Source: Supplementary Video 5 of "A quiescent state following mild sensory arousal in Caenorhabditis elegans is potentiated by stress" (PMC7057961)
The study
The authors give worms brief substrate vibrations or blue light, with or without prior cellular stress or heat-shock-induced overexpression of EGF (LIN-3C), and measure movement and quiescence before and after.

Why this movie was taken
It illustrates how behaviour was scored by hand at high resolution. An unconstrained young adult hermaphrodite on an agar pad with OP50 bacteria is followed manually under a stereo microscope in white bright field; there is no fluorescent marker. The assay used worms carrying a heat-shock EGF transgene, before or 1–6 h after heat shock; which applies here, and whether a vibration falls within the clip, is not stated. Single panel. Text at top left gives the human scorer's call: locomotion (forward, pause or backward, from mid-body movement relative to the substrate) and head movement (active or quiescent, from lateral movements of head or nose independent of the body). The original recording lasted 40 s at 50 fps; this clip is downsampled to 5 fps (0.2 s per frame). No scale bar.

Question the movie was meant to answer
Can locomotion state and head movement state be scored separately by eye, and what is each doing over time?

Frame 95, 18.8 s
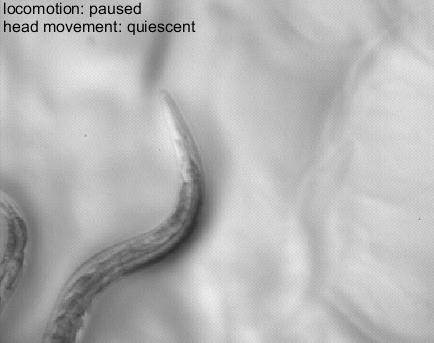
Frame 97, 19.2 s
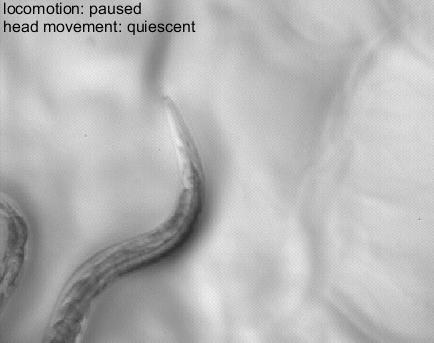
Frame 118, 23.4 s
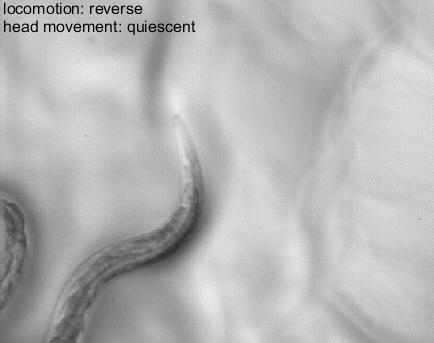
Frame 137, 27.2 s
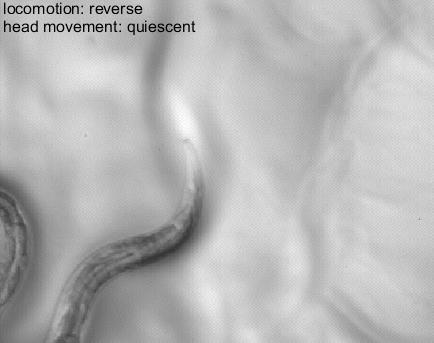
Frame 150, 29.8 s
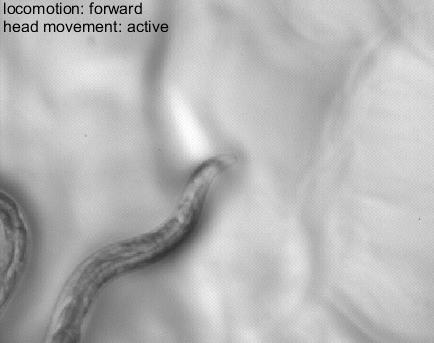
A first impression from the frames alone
The body leaves quiescence about 9 s before the head. Seen: after 18.8 s of stillness the body slides backward by 19.0 s and keeps reversing until about 28.2 s. The nose follows the curve passively, and its first independent movement comes at 28.2-28.4 s. Known: tyramine released by RIM suppresses head swings during touch-evoked reversals. Inference: either backward locomotor circuits escape quiescence before head circuits, or the reversal itself imposes head stillness. The second explanation cannot cover the initial pause, so two successive brakes may act on the head. This reversal is also slow and unprovoked by anything visible, unlike the escape reversals in which head suppression is usually described.

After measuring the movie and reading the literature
A worm backs up before its head wakes
In one filmed event, a worm that had been almost still slid slowly backward for about nine seconds with its head following, and its head first clearly bent on its own as the backing ended.

What is missing comes first. Whether the head woke late because head circuits were released late, or because the worm was reversing, needs many exits from stillness. This clip gives one, and no other movie resolves the head. The cause is therefore untested.

The sequence itself is there, in 1 of 1 event. The worm lies nearly still until frame 95; the body moves backward at frame 96 (19.0 s) while the background does not change, and it continues in small jerks for about 47 px. Over frames 98-138 the nose runs along a smooth curve with 0.31 px scatter, its steps correlated 0.90 with those of the gut boundary. It leaves the curve at frame 142 (28.2 s) and is 18 px off four frames later. The same measure thus picks up the bend that anyone can see. Its limits are that the curve was fitted to the nose track itself, so a slow smooth head movement could hide, and that nose contrast changes up to a second earlier.

Two details narrow the first reader's account. The pause is not frozen: the animal creeps forward 2-3 px over 18 s. And the scorer calls locomotion paused at frames 141-142, with the head active from 142, brief reverse at 143-144, pause, and forward from 148. Head onset thus falls at about the end of backing. Backing with a quiet head followed by a head bend is the described order of touch-evoked reversals, and RIM, whose tyramine quiets the head, is active in spontaneous reversals too. I put about 0.6 on the reversal's length setting most of the delay.

Evidence against this reading: a 0.6 s break at frames 100-102 did not release the head; on average most reversal time in the paper is not head-quiescent (Fig 6c); and the head was quiet before the reversal began. These keep a longer-lasting head quiescence alive at about 0.3, and head and body quiescence are known to be separable. Yet on average in this assay the opposite mismatch, a moving head on a paused body, is commoner. A vibration at onset left no sign in the background but is not wholly excluded. Tyramine is inference.

The source paper already labels this state in the clip and plots it in Fig 6c, and Supplementary Fig S14 holds the paired records. Only the order of onset is left over, from one event. The next step is to realign the S14 scoring on exits from joint quiescence, comparing exits that begin forward with those that begin backward.

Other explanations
A. Head quiescence outlasts body quiescence (first reader), about 0.3, not exclusive of the above. For: head quiet through the pause, through the 0.6 s break at frames 100-102 and through 9 s of backing; mean head quiescence is similar in pre-stimulus reversal and pause (Fig 6c, n.s.); RIS and ALA affect head and locomotor quiescence differently. Against: head onset falls next to the end of the reversal; on average in this assay locomotion is more quiescent (about 0.7-0.8) than the head (about 0.35) before stimulus, so the opposite mismatch is commoner.
B. Vibration near 18.8 s giving an escape reversal, about 0.08. For: the start is the fastest step (3.4 px). Against: no change in background sharpness, brightness or position at onset, frames not marked as censored, slow movement. A very small vibration could leave no trace.
C. Stage movement, refocus or splice, below 0.02: background fixed to 0.1 px, no duplicates, displacement along the body axis.
D. Tyramine/LGC-55 as the brake: literature only, untested here.

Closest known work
Nearest: PMC7057961 (source, opened): same assay and same state combination, plotted in Fig 6c and labelled in this very clip. Left over as new: only the 9.2 s order of onset in 1 event.
PMC7252393 (opened): head and body quiescence are separable in stress-induced sleep; in aptf-1 mutants the head moves while the body is still, the reverse of this event.
PMC3614513 (opened in part): touch-evoked reversal with quiet head, then a deep head bend and turn; same sequence, but evoked.
PMC8932558 (opened in part): tap- and touch-evoked reversals; head suppression through tyramine and LGC-55.
PMC8570696 (opened in part): RIM active in spontaneous and evoked reversals, with tyramine credited with head suppression; not quiescent animals.
PMC4562599 (opened in part): spontaneous tyramine release inferred in long spontaneous reversals.
PMC6736843 (abstract only): RIS as a locomotion stop neuron.

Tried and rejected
Fixed-patch phase correlation underestimated body movement because static background dominated; replaced by template and nose-tip tracking and block matching. The first 'head' template drifted along the body and was not used. Splice, duplicate frames, stage drift and focus change at onset were tested and rejected. Sharpness changes only at frames 193-201, probably as the head nears the background box (inference). Head-versus-body order could not be scored in Videos 1-3. Not run: count of exits in S14, comparison of the nose path with the initial midline, pumping (5 fps is too slow).

